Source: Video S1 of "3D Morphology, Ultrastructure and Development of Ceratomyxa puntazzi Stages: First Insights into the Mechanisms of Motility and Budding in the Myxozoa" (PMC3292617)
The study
The authors examine developmental stages of C. puntazzi, a microscopic parasite living in the gall bladder bile of the sharpsnout seabream (Diplodus puntazzo). They combine light, electron and confocal microscopy to study its form, cell composition, behaviour and multiplication.

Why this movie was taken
It records live pyriform (pear-shaped) proliferative stages in freshly collected bile, a few microlitres under a coverslip, by transmitted light (Nomarski differential interference contrast, 100x objective). There is no fluorescent marker, and no stain is mentioned for this movie. Single panel. Structures the paper names in these stages: a clear hyaline area and thin filopodia at the rounded end, small refractive granules, larger vacuoles, and one long cytoplasmic extension at the pointed end. The paper gives the body length of larger stages as about 10 to 35 µm. Several parasites of different sizes are filmed; the recording was edited and may join several clips (unsure). No clock or scale bar is visible in the frames provided, and the frame interval is not stated; many frames are duplicates.

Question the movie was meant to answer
What do the live parasites, their surface projections and their cell contents do over time, and does this differ between individuals?

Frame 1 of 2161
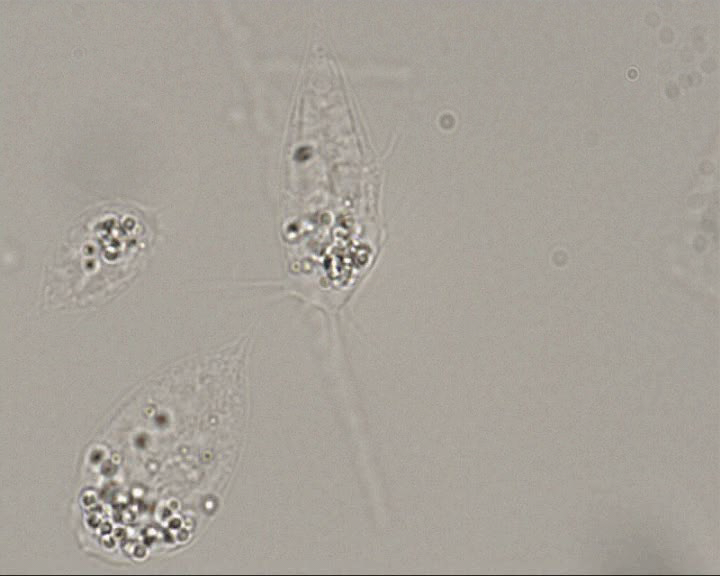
Ceratomyxa puntazzi is a myxozoan, a highly reduced parasitic cnidarian, whose proliferative stages live free in the bile of its fish host. In myxozoans generally, such a stage is an outer primary cell that encloses secondary cells, and in reduced myxozoans movement depends on the primary cell's actin cytoskeleton [PMC6843538]. Actin therefore probably shapes the body and pushes out the projections here too. The recording asks how projections and contents behave over time, and whether individuals differ.

Three parasites of different sizes lie here, and they are already polarised. In the largest-bodied one, refractive granules of unknown content crowd the rounded end while the opposite end tapers to a point. The smallest repeats this plan with fewer granules and a faint fringe of fine projections.

The third parasite is the most elaborate. Its granule-rich end is drawn into a clear hyaline corner that runs out into a frontal filopodium, with thinner filopodia beside it and on the flank. The angular membrane at their bases suggests local tension. A long strand passes behind the body and emerges beyond both ends, so it is probably foreign material; it makes the frontal filopodium look longer than it is. The tapered end is where the single cytoplasmic extension should arise. The enclosed cells are not clearly resolved, and one frame cannot show motion.

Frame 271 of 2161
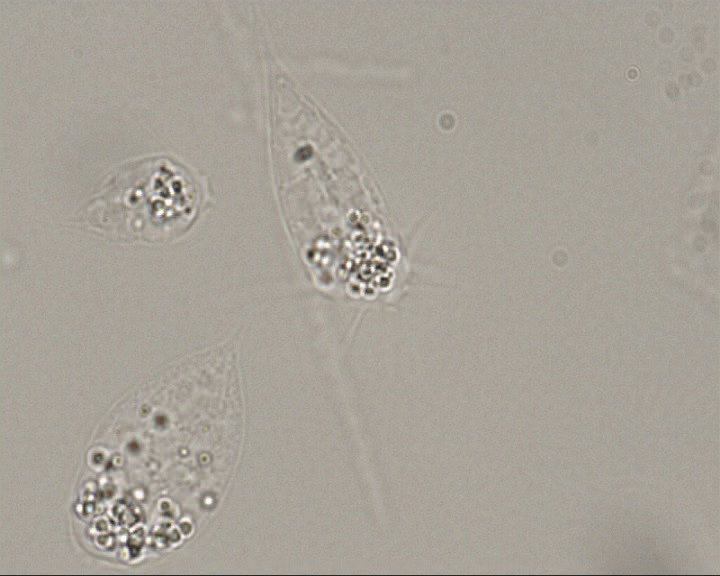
The third parasite swings its granule-rich end away from the other two while its tapered end tilts the opposite way, turning about 20° with little net travel. As it turns, its filopodia are carried back around the rounded end. One on the side facing the smallest parasite slips from the shoulder up the flank, leaning rearward, until it is lost. The frontal one first points straight ahead, then sweeps round to that same side through a much larger angle than the body turns. Short new ones sprout at the front, and by now a fan projects on the side toward which it turned. In other cells filopodia drift with backward-flowing actin [PMC7296148], so rearward cortical flow is a likely cause, but whether the filopodia pull, feel or only accompany the turn is unclear. A fine thread at the tapered end fits the named cytoplasmic extension.

The smallest parasite is the real traveller. It advances by about half its body length, rounded end first, turning one way and then back past its starting direction, and its far end draws into a clearer point. The largest holds position as its granules shuffle. Three neighbours moving so differently make bulk flow an unlikely cause, so the individual parasites are probably moving actively.

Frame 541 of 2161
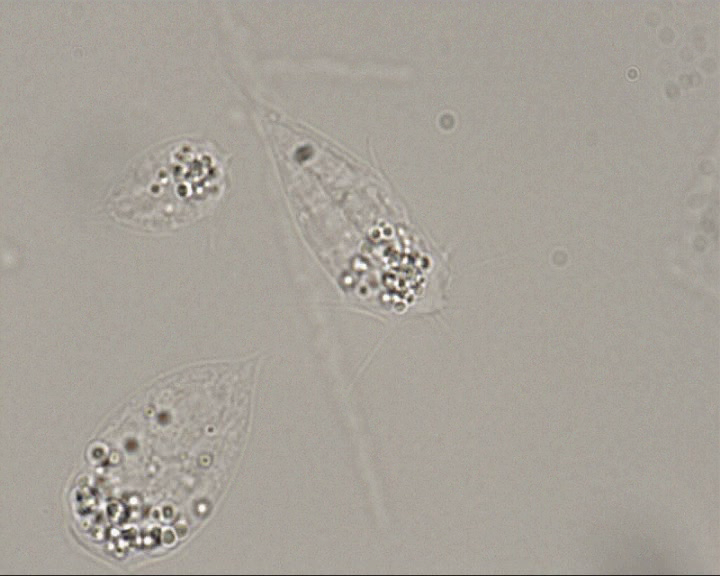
The third parasite now adds a slow advance to its turning. It moves forward by about a tenth of its body length, rounded, granule-rich end leading and tapered end trailing, while its axis swings roughly another 15° the same way. Both ends gain ground along the body axis and body length barely changes, which points to whole-cell movement rather than stretching. The smallest also creeps on rounded end first, by about a quarter of its length, more slowly than before. Late in the interval the third's rounded end clears a wider hyaline zone ahead of the granules, probably an actin-rich cortex that excludes organelles.

Filopodia keep turning over there. One points ahead, then sideways, and a similar one finally lies on the flank, as if bases slip rearward while new long ones form at the front. That would fit cortical flow or transient adhesion, but I cannot confirm it is the same filopodium. The smallest parasite also ends with a flank filopodium.

The largest mainly swings its pointed end by a few degrees and widens its hyaline margin, so individuals differ in travel.

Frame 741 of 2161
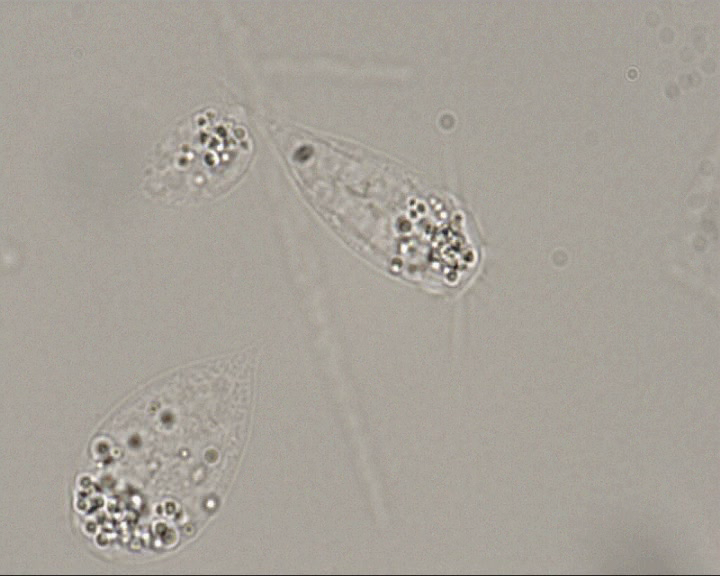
The third parasite goes back from travelling to pivoting. Its rounded end sweeps steadily sideways while its tapered end barely moves, as if lightly held. Adhesion of the tip or its extension to the adjacent strand could do this, but no attachment is resolved. The hyaline zone narrows until granules nearly reach the leading membrane, so this clear cortex probably expands and shrinks with activity.

Filopodia at the leading edge swing from pointing forward to standing out from the side, turning much farther than the body does. That supports rearward slippage of their bases, through cortical flow or drag against the surroundings; by the end long ones project from both shoulders.

The smallest parasite idles, then advances rounded end first in the later part, its tail following and its length nearly unchanged. Its flank filopodium is no longer visible. The largest stays in place while its granules regroup and its clear margin thins, so internal movement can continue without travel.

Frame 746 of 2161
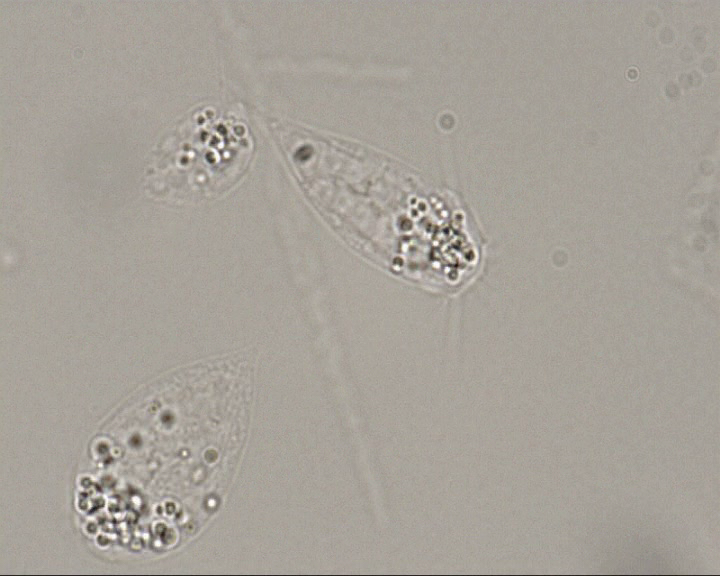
The third parasite keeps turning and the smallest keeps advancing through these few frames, so this is a short stretch of continuous motion rather than a pause. Each shifts by only about one percent of its body length, but at nearly the same rate as just before, whereas the largest does not measurably move. Slow, steady displacement beside a still neighbour again fits movement powered by each parasite itself rather than flow of the bile. In the third parasite, the granules keep almost the same arrangement against the leading membrane. The cytoplasm is therefore not streaming fast enough to rearrange its contents over so short a stretch.

The filopodia still stand out from both shoulders of its rounded end. Those on the shoulder facing the largest parasite have a doubled outline, which was already present earlier and may be either two threads or the two edges of one thick process, so it does not show new growth.

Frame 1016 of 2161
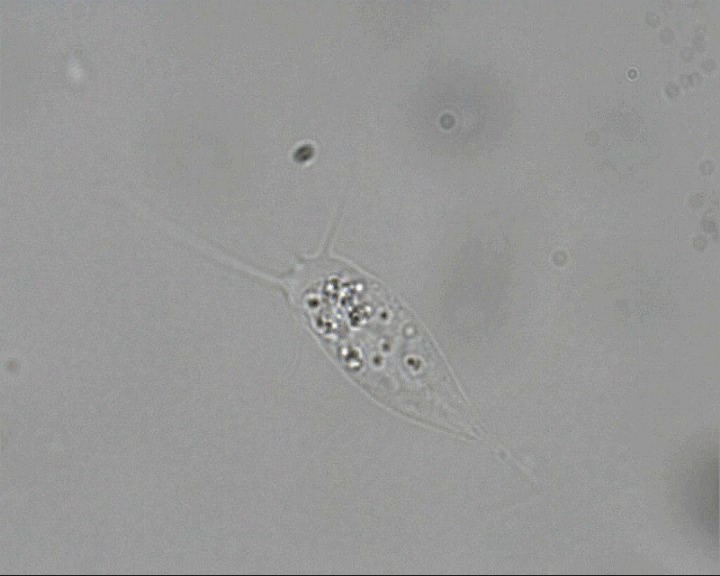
The movie cuts to another parasite, with a slim body and a long, thin cytoplasmic extension unmistakable at its pointed end. Its two ends swing in opposite directions, mostly early on, turning the body about 25° with little net advance, and then it nearly stops. The extension bends as the tip moves, and its far part ends up folded back at a sharp bend, so it behaves more like a trailing tail than a taut tether.

The filopodia give the best evidence yet for rearward cortical transport. One filopodium starts at a shoulder of the rounded end; its base slips far down the flank as its shaft tilts backward, then it is lost from view. Short new filopodia meanwhile sprout at the front, one lengthening. Actomyosin flow probably carries the bases, but the longest filopodium keeps its frontal corner, perhaps anchored.

The hyaline cap deepens while the parasite is turning and the new projections are sprouting, then changes little as it stops. A deep clear zone can therefore accompany turning and filopodial renewal as well as travel.

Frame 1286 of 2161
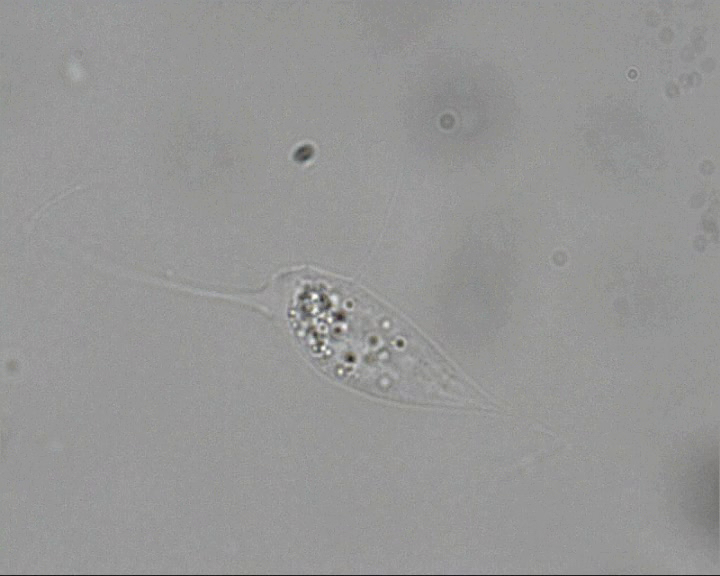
The parasite resumes its slow pivot instead of stopping: the pointed end swings mostly in the first half, while the rounded end drifts the opposite way and body length changes little. Its two main filopodia behave differently. The longest keeps its frontal corner and turns roughly with the body, while its base broadens into a clear cone, probably hyaline cytoplasm drawn in by tension or filled with actin. The thinner one slips from the front shoulder well down the flank as the front moves the other way, and its shaft leans back and becomes fainter. This supports rearward transport of its base, with the long filopodium resisting it, perhaps through a stronger cortical anchor.

The short frontal projections flatten into a smooth edge, so few new filopodia now replace those moving back. The small granules reshuffle and pack toward the rounded end, whereas the larger vacuoles behind keep a looser, slower-changing arrangement. The cytoplasmic extension follows the tip, its far part bent back, which fits a passive tail better than a fixed tether.

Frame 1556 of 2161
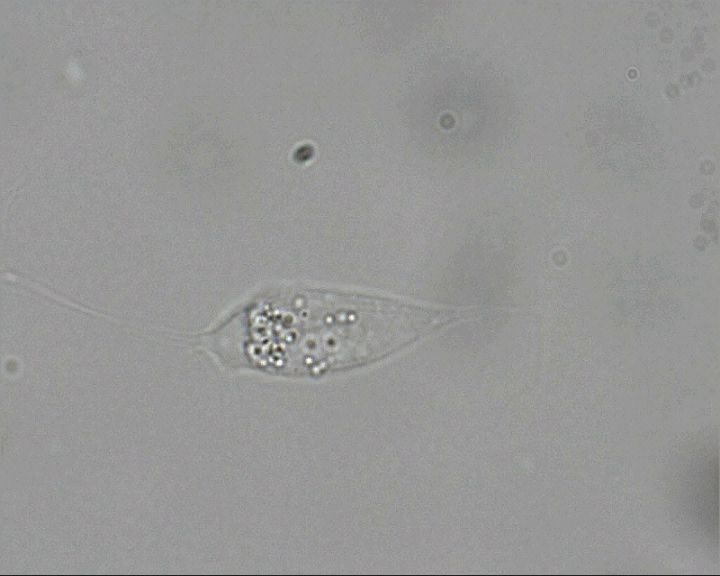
The parasite now travels, advancing toward its longest filopodium by nearly a fifth of its body length while its pointed end still swings round, turning the body by roughly another 30°. It moves quickly at first, slows, then advances again at the end, and its body length barely changes.

The front reshapes as it goes. Hyaline cytoplasm fills a wide cone beneath the filopodium while the small granules pack into a cluster behind it, probably because a dense actin cortex excludes them. The clear cone stays just as deep while the advance slows, so its depth does not simply follow speed. The larger vacuoles shift early and then mostly keep their places.

The long filopodium does not appear to haul the cell toward a fixed point: its bent, beaded part moves forward with the body, and the shaft up to it shortens little. The thin flank filopodium's base instead stays almost stationary as the body slides forward past it, until it fades from view. Rearward cortical flow gripping or dragging on the surroundings would explain this, and could supply the thrust, but adhesion is not shown. Only the near part of the cytoplasmic extension swings toward the line of the body; its far part keeps a sharp bend, so drag does not pull the whole tail straight.

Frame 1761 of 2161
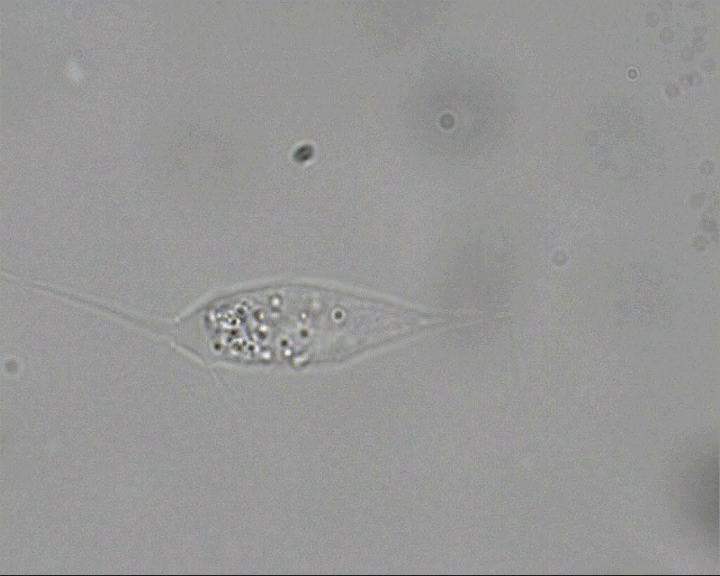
The parasite keeps advancing rounded end first, by about a tenth of its body length, slowing mid-way and then speeding up again, and it renews its filopodia on both shoulders in turn. Early on, a filopodium on one front shoulder leans back as its base slips rearward, and it is lost. Another then rises from the opposite shoulder, lengthens on a broad hyaline base, and slips back along the flank, leaning rearward, until it too is lost from view. By then thin, back-leaning filopodia have reappeared on the first shoulder. Meanwhile two fine projections on mid-flank are carried toward the pointed end and shrink to a small bump. These bases move backward while the body moves forward, so the body sliding past a fixed point cannot fully explain it; rearward cortical flow, probably actomyosin-driven, fits better.

The hyaline front blunts and thins as the second shoulder filopodium forms, then tapers again into a cone, while the advance continues throughout. The small granules spread from their tight cluster and follow the front, while two larger vacuoles keep their spacing.

The long filopodium's beaded part passes out of view ahead, further evidence against hauling toward a fixed anchor. The cytoplasmic extension follows with its far part still sharply bent, so only its near part lies in line behind the tip.

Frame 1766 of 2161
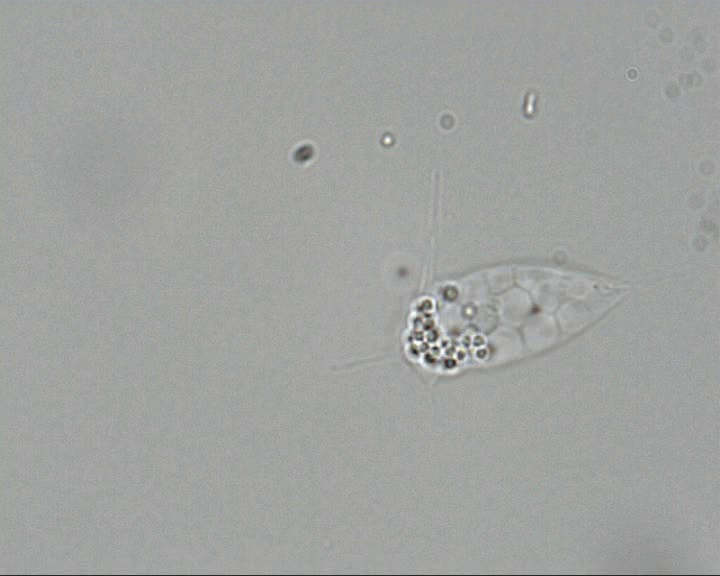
The movie cuts to another individual, so the sudden difference in shape and contents is variation between parasites, not a transformation. This one has the same polarity but a stouter body, and its contents are sorted more sharply. The refractive granules crowd against the leading membrane and down one flank, while large, clear compartments fill most of the body behind them. The compartments press one another into polygons, leaving only thin cytoplasmic partitions. They are most likely the larger vacuoles, perhaps holding fluid or stored material, and their packing may confine the granules to the rounded end. Enclosed secondary cells are an alternative, but no nuclei are resolved.

Almost no hyaline cap separates the granules from the front. If a thick clear zone really accompanies travel, this parasite should be pivoting or idling, which later frames can test. Long filopodia stand out sideways from one shoulder, another points ahead, and a faint cytoplasmic extension trails from the pointed end. No movement is evident yet.

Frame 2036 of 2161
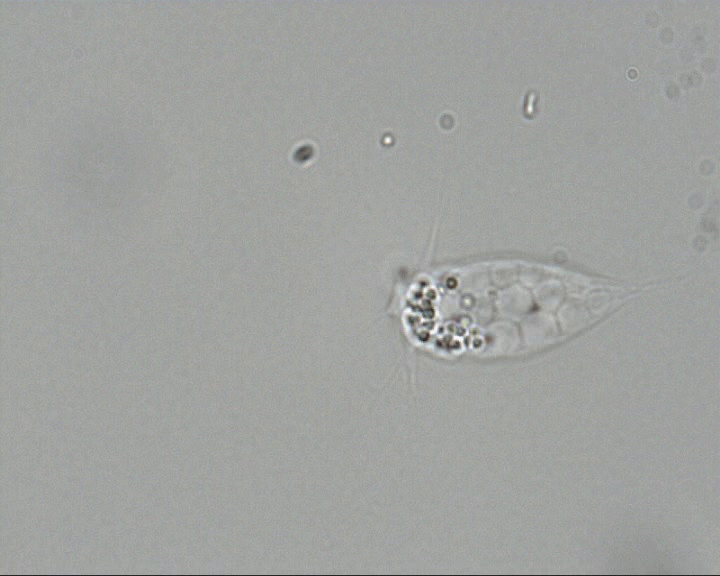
This parasite cycles its filopodia vigorously while hardly travelling, which gives the clearest case yet for rearward cortical transport. The filopodia on one shoulder first stand outright, then lean back as their bases slip down the flank, until one lies almost flat along mid-body and is lost from view. The forward-pointing filopodium meanwhile swings toward the opposite flank. A new filopodium then rises at the first shoulder and starts to lean back, while small clear projections appear at the front. Because the body stays put, sliding past a fixed point cannot explain this; actomyosin flow diverging from the front, with renewal there, probably does.

The rounded end only pivots slowly, mostly later on. The thin hyaline cap without travel fits my prediction, but flow evidently does not ensure propulsion; weak grip on the surroundings may be why. The granules reshuffle within their crowded crescent, whereas the polygonal compartments largely keep their neighbours, as tightly packed vacuoles or enclosed cells both would.

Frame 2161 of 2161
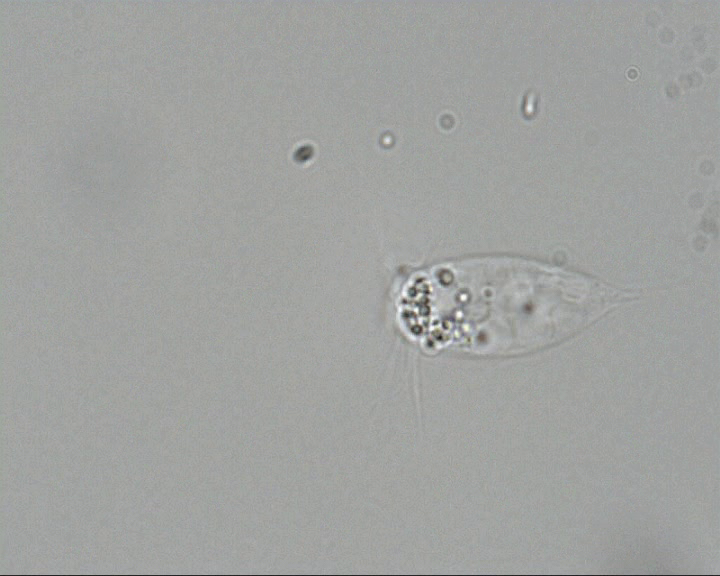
The parasite completes another filopodial cycle while staying nearly in place, but its two shoulders now behave differently. On one, the filopodium's base slips rearward as the shaft leans back, and it is soon lost from view. On the other, filopodia persist near the front, and one becomes long and clear late in the interval without its base moving far down the flank. Faint, fine projections also reappear at the front. Rearward cortical flow, probably actomyosin-driven, may be uneven around the cell, or some filopodia may be better anchored.

The hyaline cap stays thin as the body pivots slightly, again fitting weak propulsion. The flank granules draw forward into the crescent, so they remain mobile. The partitions between the large compartments fade, but a focal shift would explain this, so I do not infer fusion or loss.

Across the individuals filmed, polarity and filopodial renewal recur, whereas travel and content packing differ.

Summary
*C. puntazzi* proliferative stages are polarised. The granule-rich rounded end produces filopodia and leads during travel, while the pointed end trails a cytoplasmic extension. In myxozoans generally, an outer primary cell encloses secondary cells; none were resolved here. Actin probably builds the filopodia, and actomyosin flow may carry their bases rearward, but neither was labelled. In another myxozoan, actin and myosin inhibitors disrupt movement [PMC5159882].

In the first clip (frames 1 to about 746), one parasite turned throughout and added a slow advance of about a tenth of its length (271–541). The smallest travelled most, about half its length by 271, then crept, idled and advanced again; it was still moving at the cut. The largest stayed nearly in place while its granules regrouped. A slim parasite, in view from about 749, mostly pivoted until about 1286, then advanced until 1761, still turning until about 1540. A stouter parasite (about 1765–2161) cycled its filopodia while hardly travelling. Body length changed little during travel. Neighbours in one field moved differently, so bulk flow is an unlikely cause. Elapsed times are unknown.

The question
The movie answers it partly. Filopodia form at the rounded end, lean back, shift along the flank and disappear in every clip, although some persist near the front. The slim parasite renews them on both shoulders in turn (1556–1761). The hyaline zone widens and thins. The cytoplasmic extension follows the pointed end but keeps a sharp bend (about 1029–1761). Small granules reshuffle, gather and spread, while larger vacuoles rearrange less. Individuals clearly differ in travel, filopodia and packing. The stout parasite's polygonal compartments are probably vacuoles: in a neutral-red-stained stage from the same study (Video S2), large compartments in the same place take up dye and the granules do not. Rates, mechanisms and causes remain unanswered, because the frame interval is unknown, few individuals were filmed, and fine processes can leave focus.

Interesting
1. Filopodial bases move rearward even when the body hardly travels (1766–2036). In fibroblasts, lateral drift of filopodia follows backward actin flow and slows when myosin is inhibited [PMC7296148]. Cortical flow may here be uncoupled from propulsion by weak grip. I am fairly sure of the movement, less of the cause. Live actin imaging, actin or myosin inhibitors, and surfaces of different adhesiveness would test this.

2. The hyaline front changes depth, but not simply with travel. It is wide during some advance (541, 1541–1585), yet equally deep while the slim parasite turns (837–969) or slows (1453–1497), and thinner while it still advances (1673). The cap may reflect filopodial and cortical activity rather than speed. My confidence is low, since focus and body orientation affect the apparent depth. Time-stamped imaging of cap depth, speed and labelled actin could test it.

3. The slim parasite's longest filopodium keeps its frontal position while others slip back, and its beaded part moves forward with the body (about 1329–1556) before leaving the view. It may be specially anchored and serve in sensing or steering rather than hauling. My confidence in that function is low. Laser-cutting it, tracking beads nearby and comparing its cytoskeleton with that of shorter filopodia would test this.

